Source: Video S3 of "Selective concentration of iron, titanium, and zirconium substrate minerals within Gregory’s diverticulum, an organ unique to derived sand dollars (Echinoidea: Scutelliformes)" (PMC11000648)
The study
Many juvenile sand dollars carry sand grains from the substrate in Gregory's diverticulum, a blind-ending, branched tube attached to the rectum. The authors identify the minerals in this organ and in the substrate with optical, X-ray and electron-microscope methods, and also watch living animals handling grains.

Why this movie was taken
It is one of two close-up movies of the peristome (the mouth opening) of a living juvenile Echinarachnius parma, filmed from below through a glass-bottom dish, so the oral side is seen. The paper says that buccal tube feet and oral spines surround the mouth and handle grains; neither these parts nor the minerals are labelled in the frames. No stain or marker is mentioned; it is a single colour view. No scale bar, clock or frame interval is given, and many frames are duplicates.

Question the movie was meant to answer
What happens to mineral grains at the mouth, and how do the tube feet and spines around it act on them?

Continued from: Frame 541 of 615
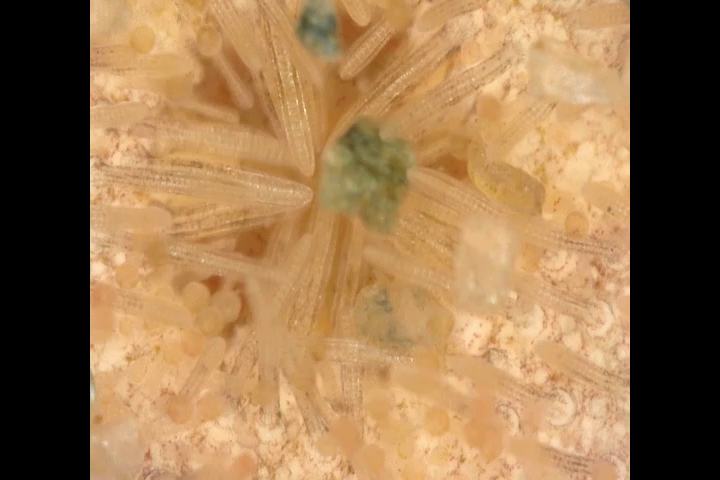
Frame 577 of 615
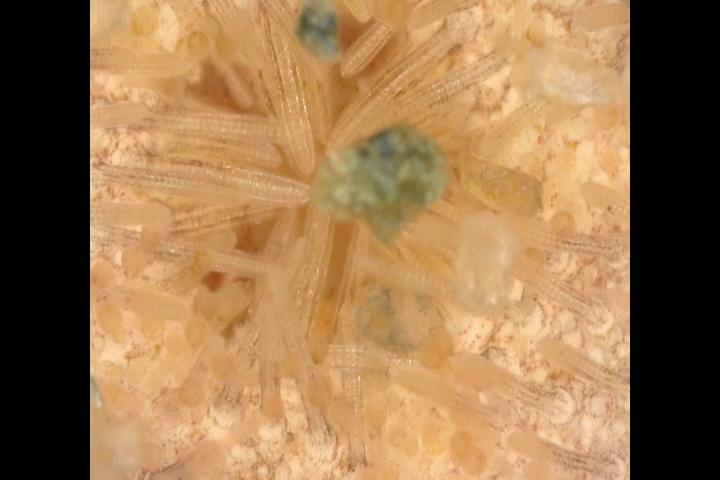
The peristome lets the dark grain roll farther out, and its handling now looks like release. The grain's outer end swings away toward the olive grain, gradually at first, exposing a dark upper facet and a longer, rounded face. One upper spine swings across the space above it and back around mid-interval. At the end the outer end flops over in a single recorded step, away from the upper spines, which now lie along that edge. They may have pushed it, or the grain simply settled onto a flat face as its support gave way.

The grain's visible area has grown by roughly two fifths, and it blurs while nearby spine tips stay sharp, so it has probably settled nearer the glass, outside the spines. Its inner edge overlaps the tip of the spine on the opposite flank only in outline, since the two lie at different focus, so this need not be a grip. Rejection is now more likely, with entry not shown.

A rounded yellowish disc, probably a tube foot tip, appears against the patchy translucent grain late, within one or two recorded images, while that grain is still almost in place. This is the clearest sign so far of a tube foot touching a grain, although the contact is seen only as overlap.

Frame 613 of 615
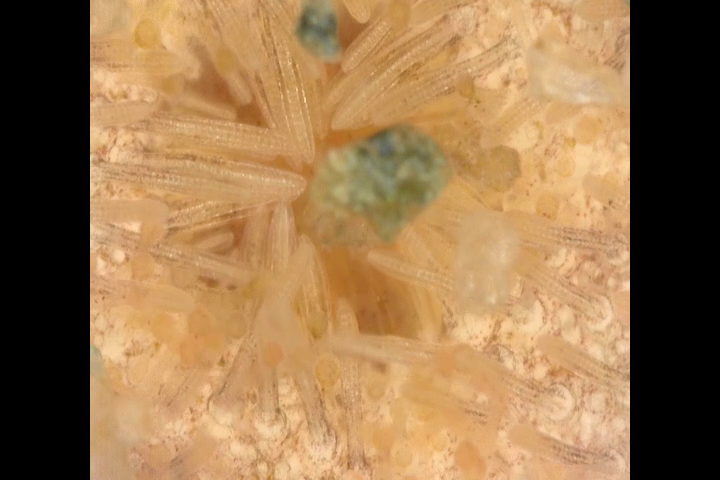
The peristome has let go of the dark grain and now draws a different one to the mouth: the patchy translucent grain slides inward and slips between the dark grain and the animal. The dark grain does not move at all, although the spines beside it draw back. A grain still in the grip would be expected to shift, so it most likely lies on the glass, blurred and still like other loose grains there. That makes release, or rejection, the best reading, though the grain has not been carried away.

The patchy grain moves slowly at first while turning, then almost vanishes from its place within a few recorded images past midway. A stalked, round-tipped tube foot lies against it as it starts, ends up at its trailing edge, and is left behind when the grain leaps in; a crosswise spine closes the space only afterwards. Neither drives the final jump, which favours a pull from the mouth side, probably by buccal tube feet. The vacated gap exposes tissue, probably peristomial membrane. A faint speckled rim, probably the patchy grain, still shows behind the dark one, so it is at the mouth region, but swallowing is not shown and no teeth are identifiable.

The olive grain turns to a rounder outline and edges inward.

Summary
The juvenile's peristome works as a many-armed gripper that ends by letting one grain go and taking in another. Peristomial spines, probably swung by muscles at their bases, hold a grain from several sides, while tube feet probably turn or pull grains from the mouth side. No clock is shown, so times are frame numbers. From frames 1 to 175 the spines cradled the dark grain, closed over it and turned it edge-on. Between 175 and 325 they loosened, re-seated it and swapped contacts, then opened abruptly near 325. They regripped it by 347 and kept rolling it, onto a narrow side by 467 and back to a broad face by 527. From 527 to 577 the grain rolled off the convergence point and over the spines, probably sinking to the glass. From 577 to 613 it stayed fixed while spines beside it moved, so it was most likely released. Meanwhile the patchy translucent grain slipped between it and the mouth. The rounded (olive) grain came in from the test by 221, then reversed direction repeatedly. No grain was visibly swallowed.

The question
The movie answers this partly. It clearly shows grains being held, turned and exchanged at the mouth. Spines close around the dark grain (137–175), swap contacts (253–307), open (321–325) and regrip (347), and probably lever it (347–373, 491–527). Release of the dark grain is the best reading of 541–613, though it is never carried away. Grains also move inward from the test (175–221, 583–605). The tube feet's part is better seen late: a round tip lies against the patchy grain from about 570, but it is left behind as the grain jumps in, so adhesion and pulling remain inferred. Ingestion and biting by teeth are not shown here. In the companion close-up, whose caption describes selecting and swallowing heavy grains, a small dark grain does disappear between the spine tips. This movie alone cannot show whether grains reach Gregory's diverticulum, or whether they are chosen by mineral.

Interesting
1. Spines often exchange contacts in staggered fashion while others hold (253–307), yet at 321–325 several open almost together. This could mean local reflexes at each spine with an overriding signal from the nerve ring. Exchange: fairly sure; control: speculative. Test by continuous high-speed filming, touching single spines, and cutting local nerves.

2. The dark grain starts sliding before the nearby spines reach it (467–491), and the patchy grain jumps inward, leaving a tube foot behind at its trailing edge (595–605). Hidden buccal tube feet could supply the main transport, with spines as stops. Moderately sure. Test with side-view or tilted imaging, and by selectively disabling buccal tube feet.

3. The dark grain is turned repeatedly, then apparently dropped, while the patchy grain is taken in behind it (577–613). Rolling could be sensory inspection, size fitting, failed ingestion, or rasping: juvenile sea biscuits rasp organic matter off sand grains that are worked by tube feet and held by the peristomial membrane [PMC2842294]. Low confidence. Test by offering matched grains differing only in mineral, size or surface film, and scoring turns, entry, release and later diverticulum contents.

